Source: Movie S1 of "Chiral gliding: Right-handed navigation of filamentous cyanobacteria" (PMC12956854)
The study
The authors film filaments of the cyanobacterium Lyngbya lagerheimii, each a chain of single cells, which move along solid surfaces by gliding, without flagella. They ask how the physical surroundings (fully under water, or on agar in contact with air) affect the shape and path of a filament, combining microscopy with a physical model and simulations.

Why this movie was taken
It is the fully hydrated reference case, before the experiments on agar. One filament lies at the bottom of a Petri dish, entirely surrounded by liquid. Single panel, greyscale transmitted light, no fluorescent marker; probably inverted phase contrast, which the paper names for its droplet experiments but not explicitly for this movie. The filament is the long dark line. The small dark specks in the background are not identified by the paper. No strain comparison or treatment. 91 frames, 782 by 630 pixels; no clock or scale bar is printed, and the frame interval and scale are not stated.

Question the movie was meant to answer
How does a single filament move when fully under water, and what happens to its shape, orientation and direction of travel over time?

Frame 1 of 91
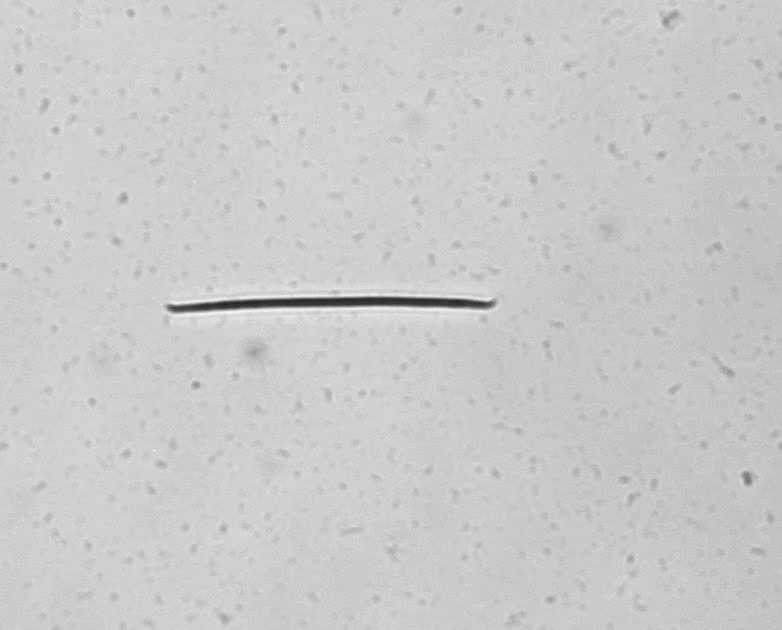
The organism is a single filament of *Lyngbya lagerheimii*, a chain of photosynthetic cells joined end to end that behaves mechanically as one slender elastic rod. It has no flagella. In filamentous cyanobacteria generally, gliding needs contact with a surface and involves secreted polysaccharide slime. The motor is still debated: type IV pili are well supported in some species, while slime extrusion and surface-fibril models have been proposed for others. Many cells probably push together along the filament's length, and reversals in other species require them to switch direction in a coordinated way. Under water, no air–liquid meniscus presses on the filament, so its shape and path should reflect propulsion, its own stiffness, and friction and adhesion at the dish floor. This is the baseline for the later agar experiments.

Here the filament is almost straight, with one shallow arch along its length and both ends bending slightly the other way, most clearly as a small hook at one tip. It has no buckles or loops, so nothing is folding it strongly at this moment. The arch could be intrinsic curvature or a bend held by surface contact. Individual cells are not resolved, and the two ends look too alike to tell which leads. A single frame cannot show whether it is gliding.

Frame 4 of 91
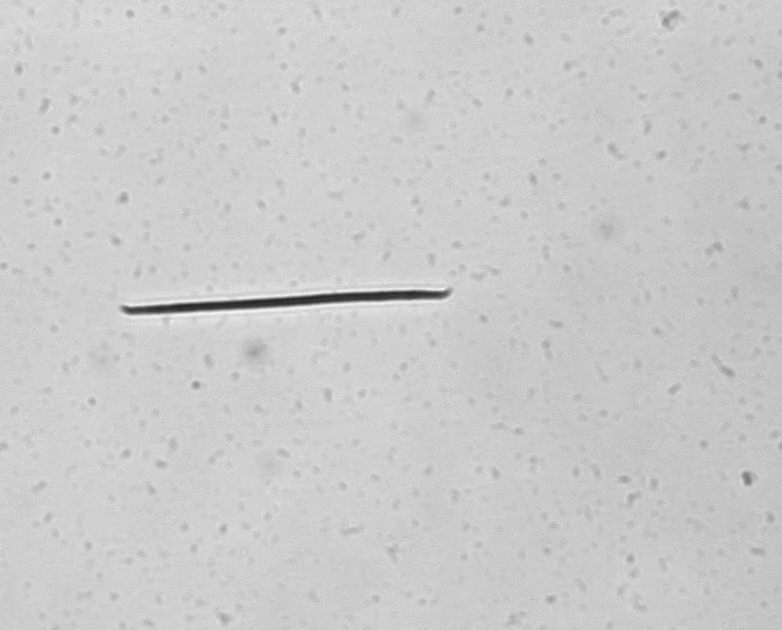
The filament is gliding lengthwise toward the end without the conspicuous hook in the first frame, so that end is now leading. It advances by roughly one-seventh of its length in similar steps while the background specks stay put, which rules out stage drift and makes passive flow unlikely. Its length barely changes, as expected if it moves as one cohesive chain.

The filament is probably also rolling about its long axis. The trailing hook turns to the opposite side, looks weaker, then returns, while the shallow arch reverses, nearly straightens and partly re-forms. A slightly curved rod seen in projection would do this as it turns; axial rotation is known in several Oscillatoria-like cyanobacteria. This favours intrinsic curvature over the bend held by surface contact that I suggested earlier, although active bending remains possible. The tail also swings sideways, tilting the filament a few degrees, so its contact with the floor cannot strictly confine it to the leading tip's track. Sampling is too sparse to give rotation speed or handedness.

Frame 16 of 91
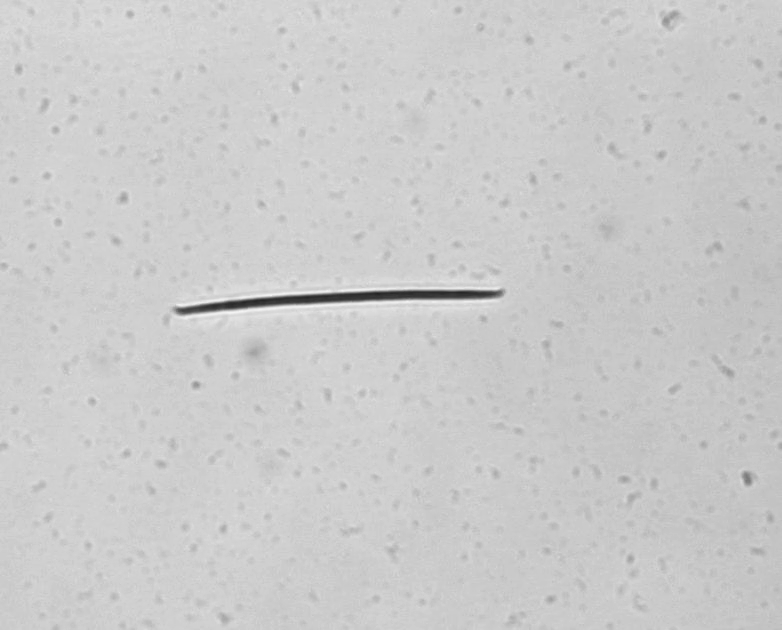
The filament reverses its gliding direction: it continues the earlier course to frame 8, has already moved back by frame 9, and the formerly trailing hooked end now leads. It covers about one-twentieth of its length per frame before the turn and regains that pace by frame 10, so the cells turn thrust around between two successive frames, with no pause long enough to see. By frame 12 it is back where it was at frame 4, and then it passes beyond, slowing a little in the last step.

Its length stays constant and it neither buckles nor turns around. Probably the cells along the chain switch thrust direction nearly together, or its stiffness absorbs any brief conflict. In *Nostoc* hormogonia, the Hmp system moves the pilus regulator HmpF to the new leading pole of each cell at a reversal (PMC12288463); whether *Lyngbya* uses it is unknown. No obstacle is visible at the turning point, so the reversal may be spontaneous, though an unseen cue is possible.

The body bows slightly to one side up to frame 10 and arches to the other by frame 11, then alternates between arched and nearly straight. This still fits a curved rod rolling, and the favoured side has changed together with the travel direction. Whether the roll reversed too cannot be determined.

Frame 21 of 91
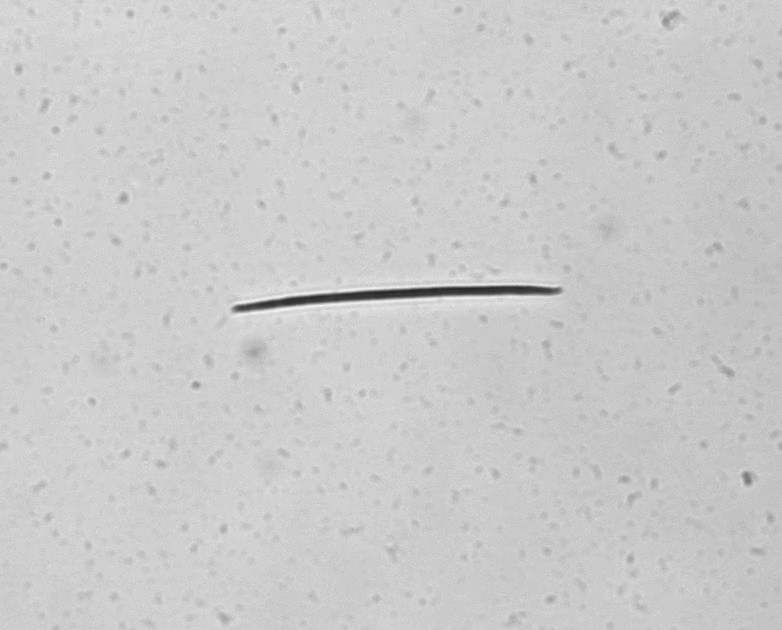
The filament keeps gliding steadily with the same end leading and no second reversal. It covers about one-sixth of its length in five frames, somewhat slower than the one-twentieth per frame noted earlier. Both ends advance together and its length and tilt hold nearly constant, so the cells are pushing the chain as a unit, without measurable compression or stretch.

The leading tip tilts one way in frames 16, 18 and 20 and the other way in 17, 19 and 21, and the trailing tip also alternates between hooked and straighter. This supports rolling with a period near two frames, although sampling could disguise a faster rotation.

The main arch, however, stays bowed to the same side and only changes depth, so my rigid curved-rod explanation is incomplete. Probably a small intrinsic tip bend turns with the filament while surface friction slows reorientation of the larger arch; active flexing remains possible. The arch travels with the filament and is not left as a fixed track, so the tail does not exactly retrace the path of the cells ahead.

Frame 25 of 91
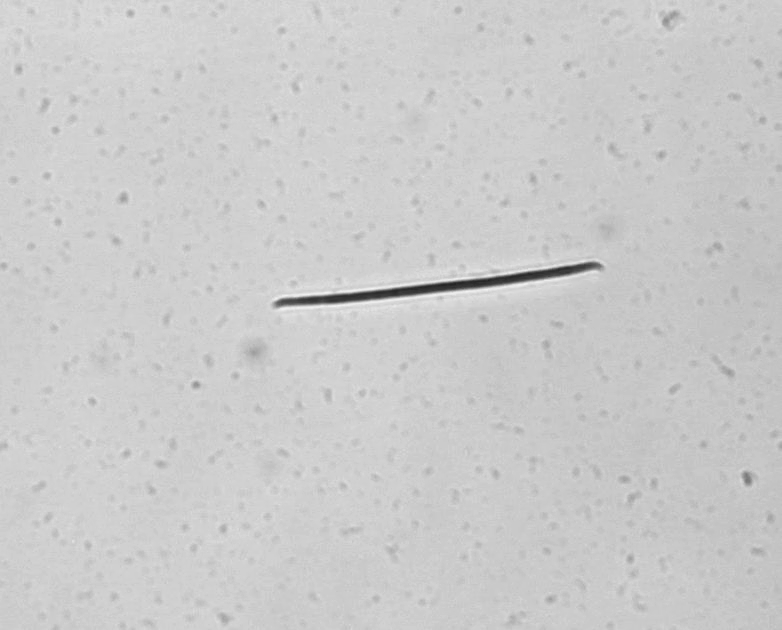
The filament keeps gliding with the same end leading, and its body abruptly switches the side to which it bows. It travels about one-eighth of its length in four frames, close to its recent pace, with no reversal and almost no change in length.

Through frame 24 the arch stays on one side while the leading tip keeps alternating its tilt. By frame 25 the body is nearly straight, bowed slightly the other way, with both tips hooked opposite to this new bow. The leading end swings sideways much more than the tail, turning the filament's axis by about three degrees.

This supports friction or adhesion holding the larger arch while the tips turn more freely. Probably the rolling filament stores bend or twist until a contact slips and its curvature flips over. Active bending, or partial detachment of the front, could look the same. Such flips might gradually change the heading without interrupting thrust, but one event cannot show whether the new direction persists.

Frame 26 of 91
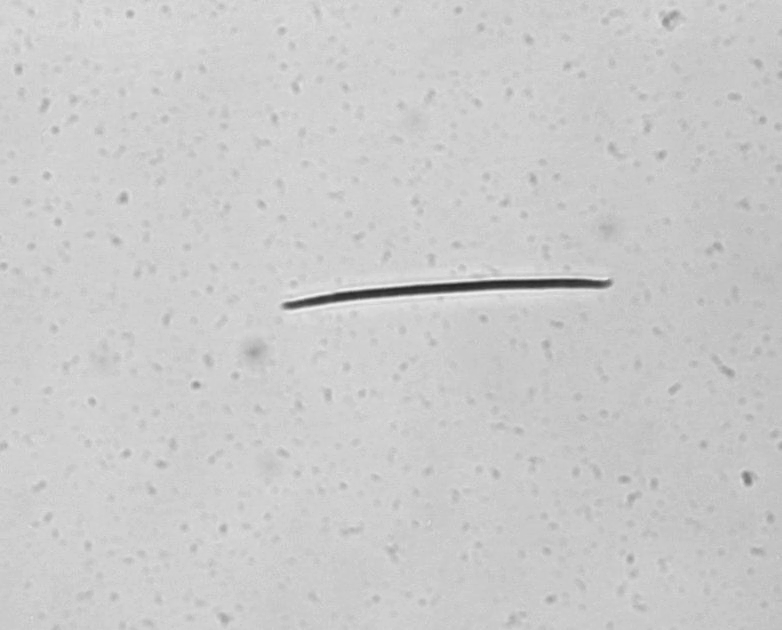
The filament snaps its body curvature back to the side it had held through frame 24, so the flip at frame 25 was a brief excursion and not a lasting change of state. The same end keeps leading and the filament advances by about one-thirty-fifth of its length, close to its recent pace, so thrust along the chain is not interrupted.

The middle barely shifts sideways and the tail only slightly, while the leading end swings across by roughly two filament widths, turning the axis by two to three degrees. This swing is similar in size to the previous one and probably largely cancels it, which weakens my idea that such flips gradually steer the filament. The leading tip's hook reverses together with the arch, as a pre-curved rod would do when it rolls half a turn. Probably surface contact favours one arch orientation and the roll only occasionally carries the body past it; active bending is still possible.

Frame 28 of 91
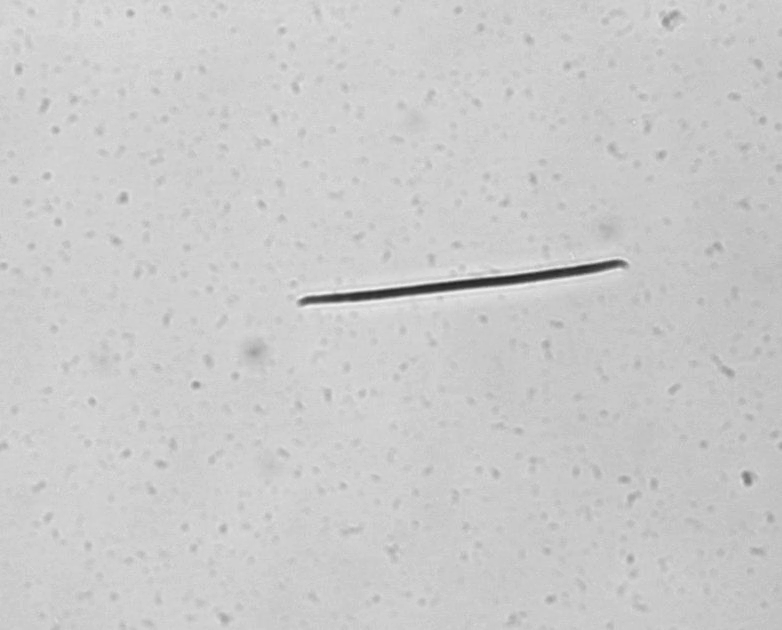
The filament flips its body curvature again, so the excursion at frame 25 was not a one-off. The flip happens between frames 27 and 28: the arch is slightly deeper at 27, then the body is nearly straight with a faint opposite bow, and both tip hooks reverse with it. Arch and tips changing sides together fits a pre-curved chain rolling as one body, and weakens my idea that the tips turn while friction holds the arch. The leading hook stays on one side at 26 and 27, so the roll period of about two frames I suggested is not reliable.

The same end leads, and length is unchanged. The filament advances about one-twentieth of its length over both frames, mostly in the second, perhaps because a surface contact held it and then slipped. The leading end swings sideways by about two filament widths and the tail by roughly half a width, tilting the axis by about 2.5 degrees, opposite to the swing at 26. This looks like heading wobble rather than sustained steering; active bending remains possible.

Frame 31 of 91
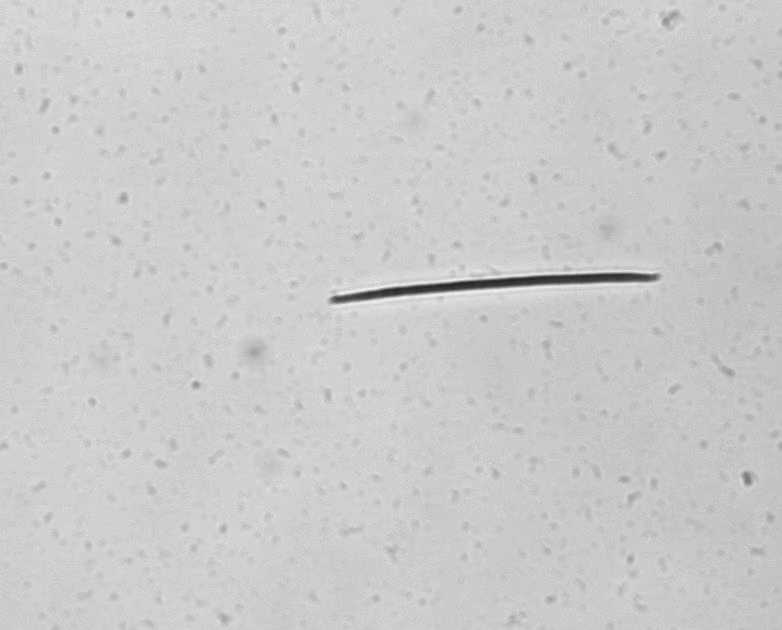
The filament returns to its usual arched shape within one frame, so the reversed bow at frame 28, like the one at 25, was short-lived. By frame 29 the arch is about one filament width deep, and it becomes a little under half as shallow again by 31 without changing side, to just over half a width. The leading tip's hook switches sides with the arch, then is nearly straight by 31.

A three-frame cycle would have predicted another flip at 31, but none occurs. A rigid curved rod rolling evenly should also spend similar time bowed each way. Probably surface contact delays the roll in one orientation and it slips quickly through the other, though sparse sampling or active bending could mislead here.

Gliding continues with the same end leading and constant length: the filament advances about one-tenth of its length, fastest in the last step. The leading end swings back sideways by nearly two filament widths, tilting the axis by about 2.5 degrees and largely cancelling the swing at 28, which supports heading wobble rather than steering.

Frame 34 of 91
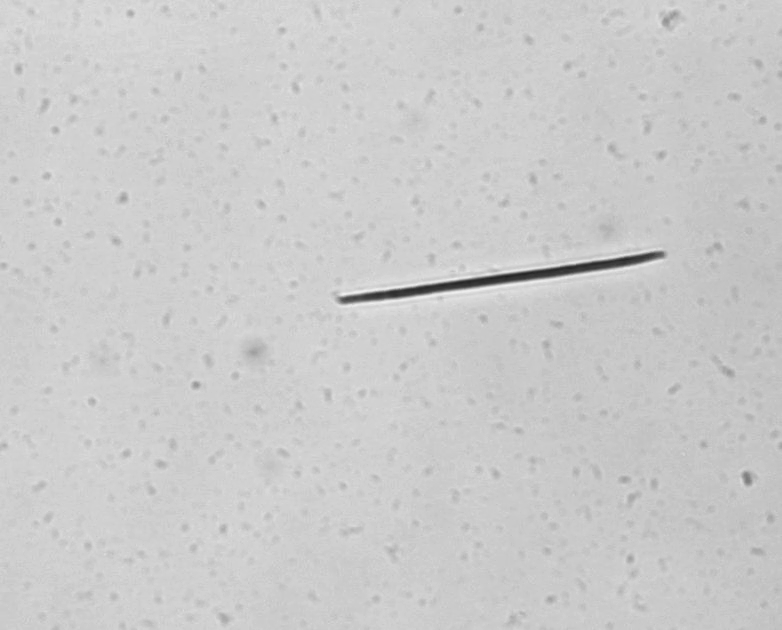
The filament backs up in the last step, probably the start of its second reversal. The same end leads through frame 33 as the filament advances about one-twentieth of its length in two frames. By frame 34 both ends have shifted back by about one-fortieth of its length, while the specks stay fixed. Its length is unchanged, so the cells move as one chain and do not visibly push against each other. One backward step could also be a brief slip, so sustained reversal remains unproven.

The body changes shape first. Its arch deepens to about one filament width at 32, then is nearly straight at 33 as the front swings sideways by roughly two widths. The axis turns about 3.5 degrees overall. Unlike at 25, the straighter shape persists into the next frame. Perhaps the roll stalls or turns back as thrust switches, but the flip began while the filament still advanced, and similar flips occurred without reversal, so a causal link is unsupported.

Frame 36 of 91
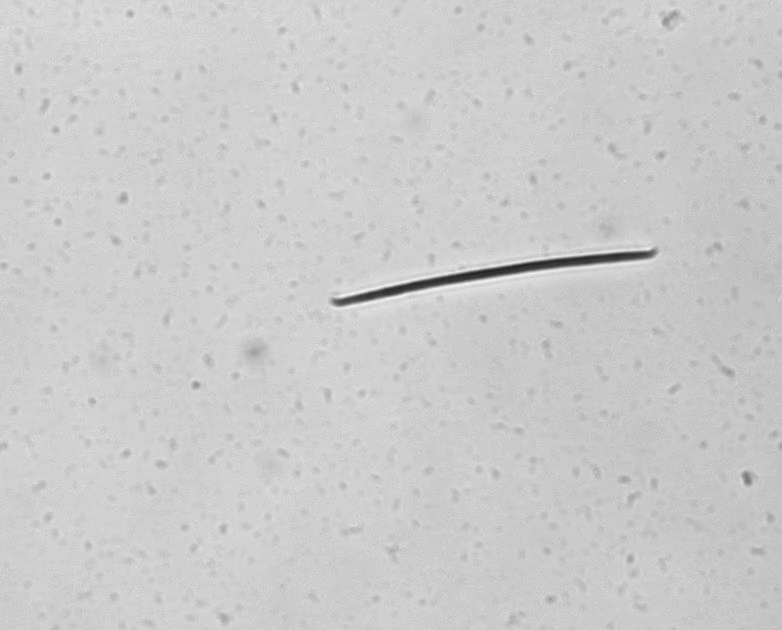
The filament keeps moving backward, which makes the brief slip I considered at frame 34 less likely and supports a second reversal. The end that was trailing now leads. Both ends move back by about one-fortieth of the filament's length over two frames, most of it in the first step, and the length stays constant. This is much slower than after the first reversal, so the cells' new thrust is probably weak, incompletely coordinated or opposed by surface adhesion; a stall remains possible.

The nearly straight body re-forms an arch by frame 35, and it deepens to nearly one filament width by 36. The hook at the formerly leading tip bends opposite to the arch, as expected if the pre-curved chain is still rolling while it hardly advances. This argues against a lasting roll stall, although active bending could look the same. Here the middle moves sideways while the ends barely do, and the axis tilts by less than one degree, so an arch change need not swing the heading.

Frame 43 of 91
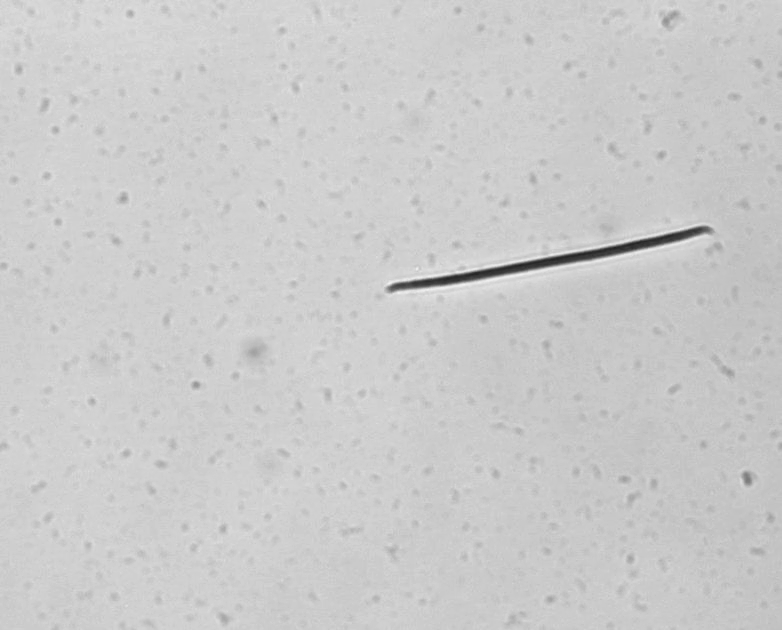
The filament stalls, then resumes gliding with the end that led from frames 9 to 33, so the second reversal turns out to be a brief backward excursion. The filament barely moves through frame 38, advances clearly by 39, which already makes up the lost ground, and has covered about one-sixth of its length by 43. Probably some cells switched thrust while others did not, and the original direction won; temporary adhesion is an alternative. Constant length and the absence of buckling show that any conflict did not visibly compress the chain.

The heading did not recover, however. In similarly deep-arched views the axis is tilted about five degrees more at 37–42 than at 32, before the excursion. So the filament came out of it on a new course, unlike the swings at 25 and 28, which cancelled.

During the stall, the arch and the leading hook also stay nearly fixed. Once gliding resumes, the hook straightens, and between 42 and 43 the deep arch gives way to a nearly straight body with the leading hook reversed. This favours coupled gliding and rolling, as known in another gliding species (PMC12286601). The gradual deepening of the arch as the filament backed up and slowed also fits a roll that follows the distance travelled, although sparse sampling could hide turns.

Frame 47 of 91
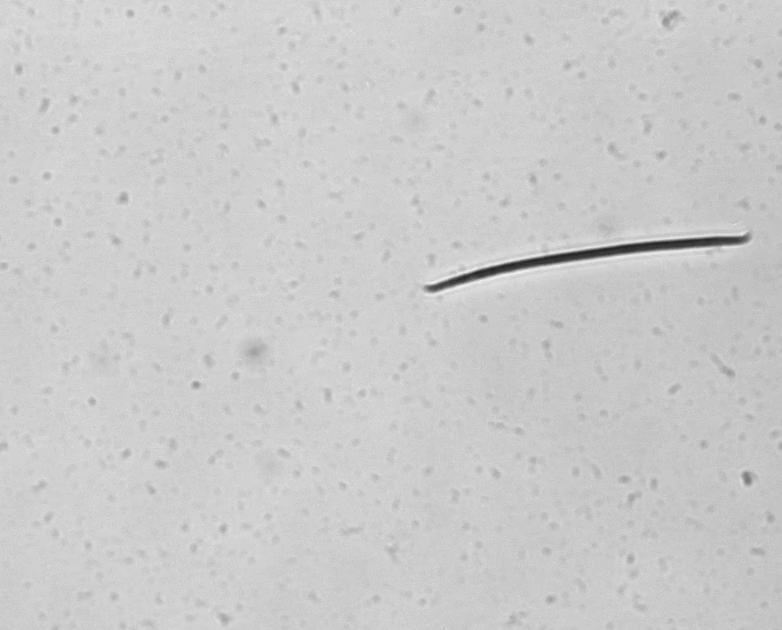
The filament keeps gliding with the same end leading, advancing about one-ninth of its length in four frames with no measurable change in length. Thrust is therefore sustained after the brief backward excursion.

Its nearly straight shape at 43 is again short-lived: by 44 the body is arched by about one filament width to the usual side, and the leading hook has switched sides. Both ends swing to one side while the middle hardly shifts laterally, so the axis tilts by only about one degree. A pre-curved chain turning over around a contact near its middle could do this; active bending could too.

The arch and both hooks then weaken together at 46 and return on the same sides by 47. This supports whole-body rolling with one favoured orientation, probably set by surface contact. Whether the chain rocks back or completes an unseen turn is unresolved, so continued gliding does not prove continuous rotation.

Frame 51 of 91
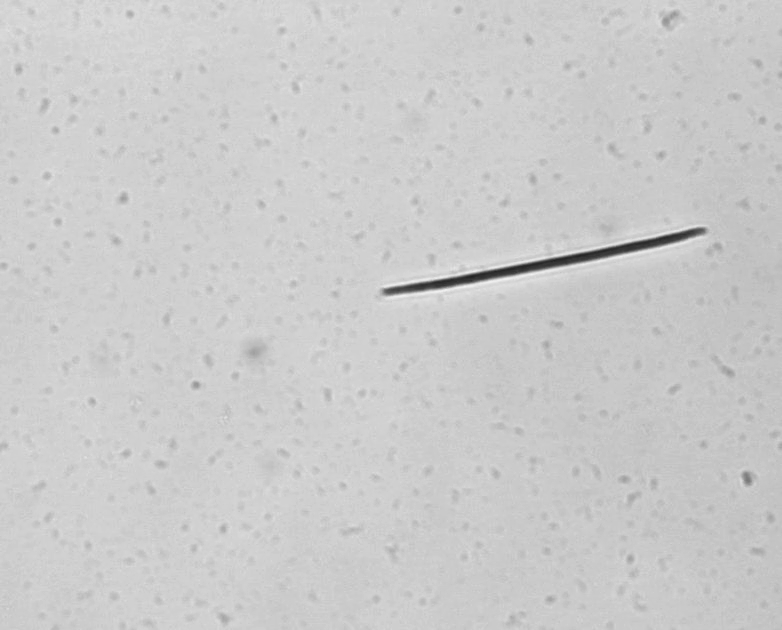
The filament reverses again: it slows almost to a halt between frames 47 and 48, and by 49 both ends are moving back the way they came, so the end that had been trailing now leads. It retreats by about one-seventh of its length by 51. The first backward step is about one-twenty-fifth of its length and the next two about one-twentieth, faster than its pace just before. Thrust therefore fades over about two frames and is then rebuilt in the opposite direction within one, as at frames 8–9 and unlike the weak excursion at 34–36.

Length stays constant and the chain does not buckle, so the cells along it probably switch nearly together. In another gliding cyanobacterium, reversals show a similar slowing and re-acceleration with the cells staying coordinated (PMC12286601). Nothing visible blocks the leading tip, so the trigger is unknown.

While the filament hardly moves, the deep arch and both hooks stay fixed. Once it backs up, the body is nearly straight at 49 with both hooks switched, slightly arched to the usual side at 50 and nearly straight again at 51. This second joint arrest supports coupled propulsion and rolling, although active bending is still possible. The axis tilts by only one to two degrees.

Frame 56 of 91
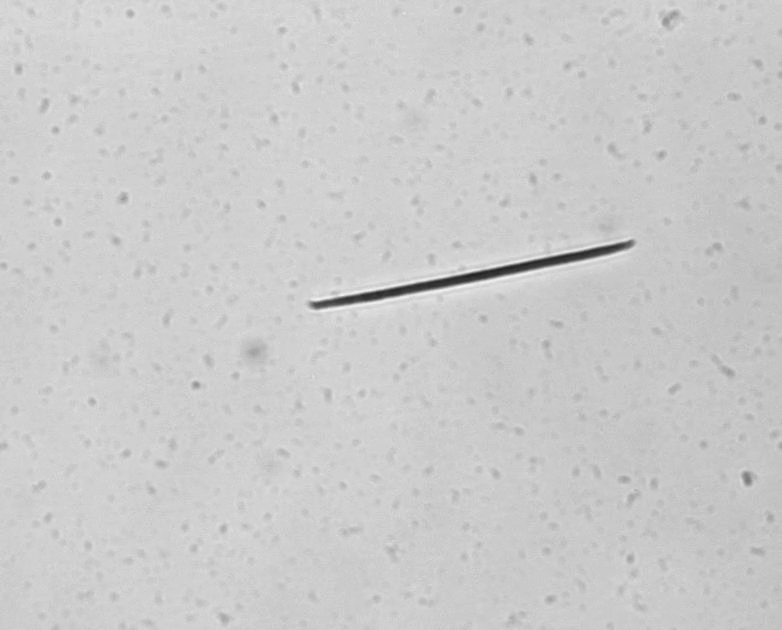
The filament keeps gliding in its new direction, with the formerly trailing end in the lead, so the reversal after 48 is sustained and not another aborted excursion. It covers a little over one-fifth of its length in five similar steps at constant length. Its displacement lies within about a degree of its own axis, and the axis wobbles by only about one degree before returning, so thrust acts along the chain with almost no sideways slip.

The usual arch has disappeared. The body is nearly straight except at 54, when it bows by about half a filament width to the opposite side. By 55 that bow is nearly gone and the leading and trailing hooks have changed, as expected of a rolling pre-curved chain. If it is rolling, steady progress suggests that thrust-producing sites are spread around the circumference as well as along the length.

The same straight or oppositely bowed shapes dominated at frames 2–8, when this end also led. The side favoured by the body may therefore depend on travel direction, for instance if the roll reverses with thrust and friction then bends the chain the other way. That is a guess; sparse sampling or active bending could also explain it.

